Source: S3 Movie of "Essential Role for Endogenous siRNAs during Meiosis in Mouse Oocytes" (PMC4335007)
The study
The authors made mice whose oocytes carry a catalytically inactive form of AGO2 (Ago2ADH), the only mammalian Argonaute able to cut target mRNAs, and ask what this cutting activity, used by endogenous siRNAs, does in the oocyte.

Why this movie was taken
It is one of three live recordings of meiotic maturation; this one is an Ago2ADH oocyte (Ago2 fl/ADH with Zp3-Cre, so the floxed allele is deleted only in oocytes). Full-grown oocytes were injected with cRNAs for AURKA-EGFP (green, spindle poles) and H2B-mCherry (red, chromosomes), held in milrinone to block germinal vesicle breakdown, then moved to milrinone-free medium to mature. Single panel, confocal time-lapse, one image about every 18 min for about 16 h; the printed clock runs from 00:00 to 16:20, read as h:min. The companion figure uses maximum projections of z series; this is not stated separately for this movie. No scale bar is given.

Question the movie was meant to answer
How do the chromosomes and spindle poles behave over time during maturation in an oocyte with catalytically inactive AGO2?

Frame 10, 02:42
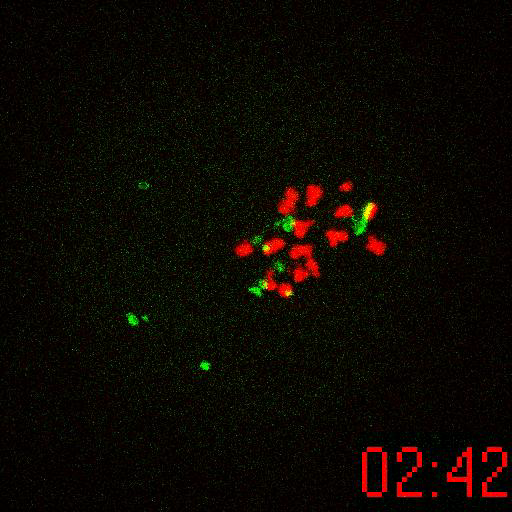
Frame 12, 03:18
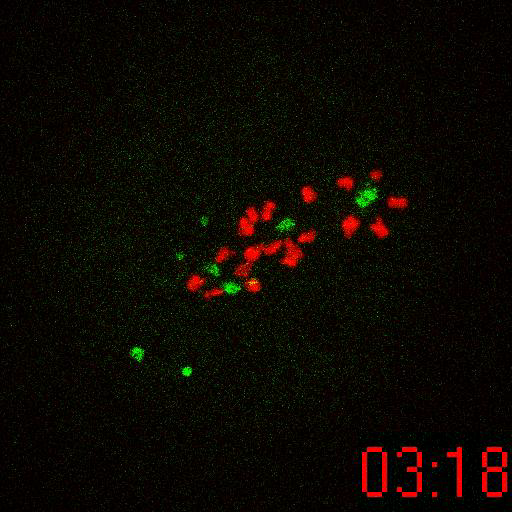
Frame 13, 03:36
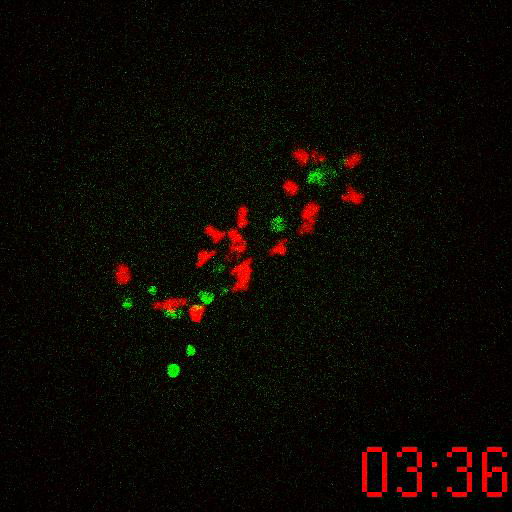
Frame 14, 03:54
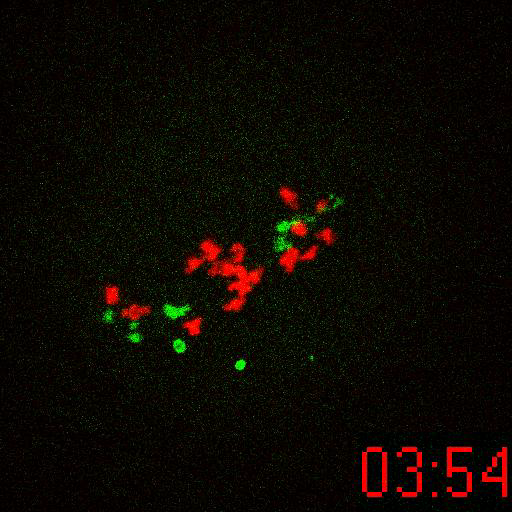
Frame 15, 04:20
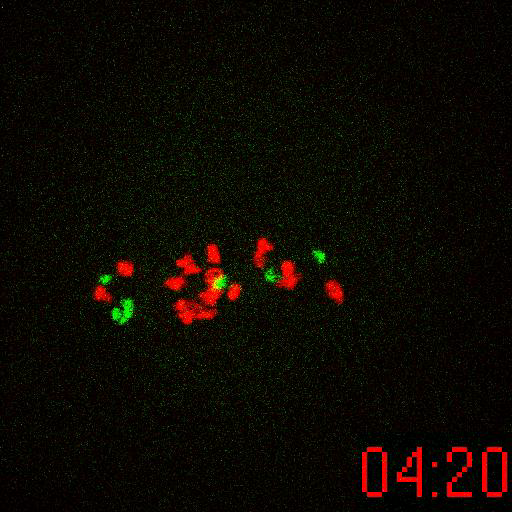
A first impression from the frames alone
The bivalents spread to about three-quarters of the oocyte diameter within about three hours of presumed envelope breakdown, then partly draw back. Frames show a rapid, directional spread from a compact cluster between 02:06 and 03:36, with shortening and a central cluster from 03:54. It is the first clear difference from the companion control described in the notes and comes hours before anaphase is due. It is therefore unlikely to be premature anaphase or a late result of arrest. Inference: a balance of outward and inward spindle forces is abnormal at first, then partly compensated, perhaps as kinetochore fibres form.

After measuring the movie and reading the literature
Chromosomes overspread along the early spindle, then regroup
In both filmed mouse egg cells lacking AGO2's cutting activity (2 of 2), the chromosomes string out across about three-quarters of the cell two to three hours after the nucleus breaks down and then mostly regroup, which the one filmed control does not do; the paper already reports the early scattering.

What cannot be tested comes first: these are 2D movies of two mutant oocytes and one control, without microtubule or kinetochore labels. Cause and mechanism are therefore open.

A mouse oocyte normally keeps its bivalents in a compact ball or belt after nuclear breakdown while the spindle slowly lengthens. The finding says that an oocyte with cutting-dead AGO2 instead throws them across three-quarters of the cell, then draws them partly back.

The spread is real and repeats in 2 of 2 mutants. In the main movie the array grows from 117 px at 02:06 to 277 px at 03:36 at any threshold tried, in a cell about 345-385 px wide, so 0.72-0.80 of the diameter. The other mutant reaches 278 px. It condensed its chromatin more than an hour later by the clock, and its spread was correspondingly later relative to condensation, peaking about two hours afterwards against three. The one control stays at 140-157 px at most before frame 20, with its marked poles 49-135 px apart through metaphase, and finishes meiosis I.

The draw-back is narrower than first described. Chromosomes gather centrally in both mutants. In the main movie the share near the middle rises from 0.44 to 0.76 with a change of shape that tilting cannot give. But the spindle itself shortens in only 1 of 2: the main poles go from 255 to about 190 px, while those of the second mutant stay at 227-258 px, and a change of brightness and orientation interrupts that movie at the critical frame. Nor is the new length stable, since the main array lengthens again to 237 px at frames 31-36.

The best reading is premature over-extension of the early spindle axis, followed by incomplete congression on a long spindle. Pulling by several scattered organising centres is the main rival: outlying centres join in both mutants and not for hours in the control, but joining coincides with onset in one and follows it in the other. Anaphase and light damage fit poorly. The first reader's force-imbalance idea is reasonable but generic; stretched bivalents in one movie are compatible with kinetochore-fibre tension, no more.

The paper already reports scattering of chromosomes and organising centres at breakdown, a long abnormal spindle, and later alignment of most chromosomes in the S3 type (Fig 3). The nearest outside result is mild HSET excess, with early over-long spindles and pole-to-pole scatter, but with full shortening and division. What is left is the measurement.

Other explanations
1. Bivalents pulled toward several dispersed MTOCs rather than one over-long spindle (about 25%). For: outlying MTOCs join the array in 2 of 2 mutants but stay apart for hours in the control. In S2 joining coincides with spread onset (far AURKA area 535 to 71 px between f10 and f11, extent 99 to 124). Against: in the main movie the spread is well under way at f10-12 with 3-4 MTOCs still outside (area 333-358 px), and the last join only at f13-15. So capture as trigger fits 1 of 2. It may coexist with the main reading.
2. Projection, tilt or drift (under 5% for the spread). Projection only shortens, so 277 px is a lower bound. For S2's draw-back it cannot be excluded: the green background falls from 53.6 to 31.7 between f15 and f16 and the array looks re-oriented, although it had shortened from 259 to 222 px by f15. Control end-on orientation is unlikely because its poles are seen in plane at 108-135 px.
3. Premature anaphase (under 3%). A central cluster re-forms and no division follows.
4. Reporter or light damage (under 5%). The control with the same reporters completes meiosis I, and fixed mutants are also abnormal. Reporter dose per cell is unknown.
5. Kinetochore-fibre formation causing draw-back (the first reader's idea). Bivalents look stretched along the axis in S2 from f16, which is compatible with it, but there is no direct test.

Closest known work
Nearest: PMC4335007 (source, opened): same event in words and Fig 3H; lengths and time course not given.
PMC5797964 Bennabi 2018 (opened): HSET overexpression gives early over-long spindles, pole-to-pole chromosome scatter, later shortening, residual misalignment. Same early sequence in mouse oocytes; differs in cause, timing, full shortening and in reaching anaphase.
PMC2736168 Kaneda 2009 (opened): Ago2-null oocytes, abnormal spindles and unclustered chromosomes; fixed only.
PMC12457643 Kif11 haploinsufficiency (opened): reduced elongation, opposite direction.
PMC7253481 (opened; no relevant passage). PMC4501430 (abstract only).
Left as new: the numbers (0.72-0.80 of diameter, 2-3 h after condensation, 2 of 2) and that chromosomes gather while the poles stay far apart in one of the two.

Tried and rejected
My first draft called this a spindle-length overshoot with a stable settled length. Measuring pole separation and the full time course went against it: S2 poles stay at 227-258 px, and the main array re-lengthens at f31-36. Capture of outlying MTOCs as the trigger was tested and fits only 1 of 2. First-pass lengths were spoiled by clock pixels in S2 and a stray red speck at main f17, redone in a check. Low-threshold green outlines overestimated the oocyte (388-507 px). In a few S2 frames (16, 17, 27, 36) one pole was not counted as array-associated, so those zeros or 34 px are detection failures. Tilt alone was rejected for the main draw-back by kurtosis.

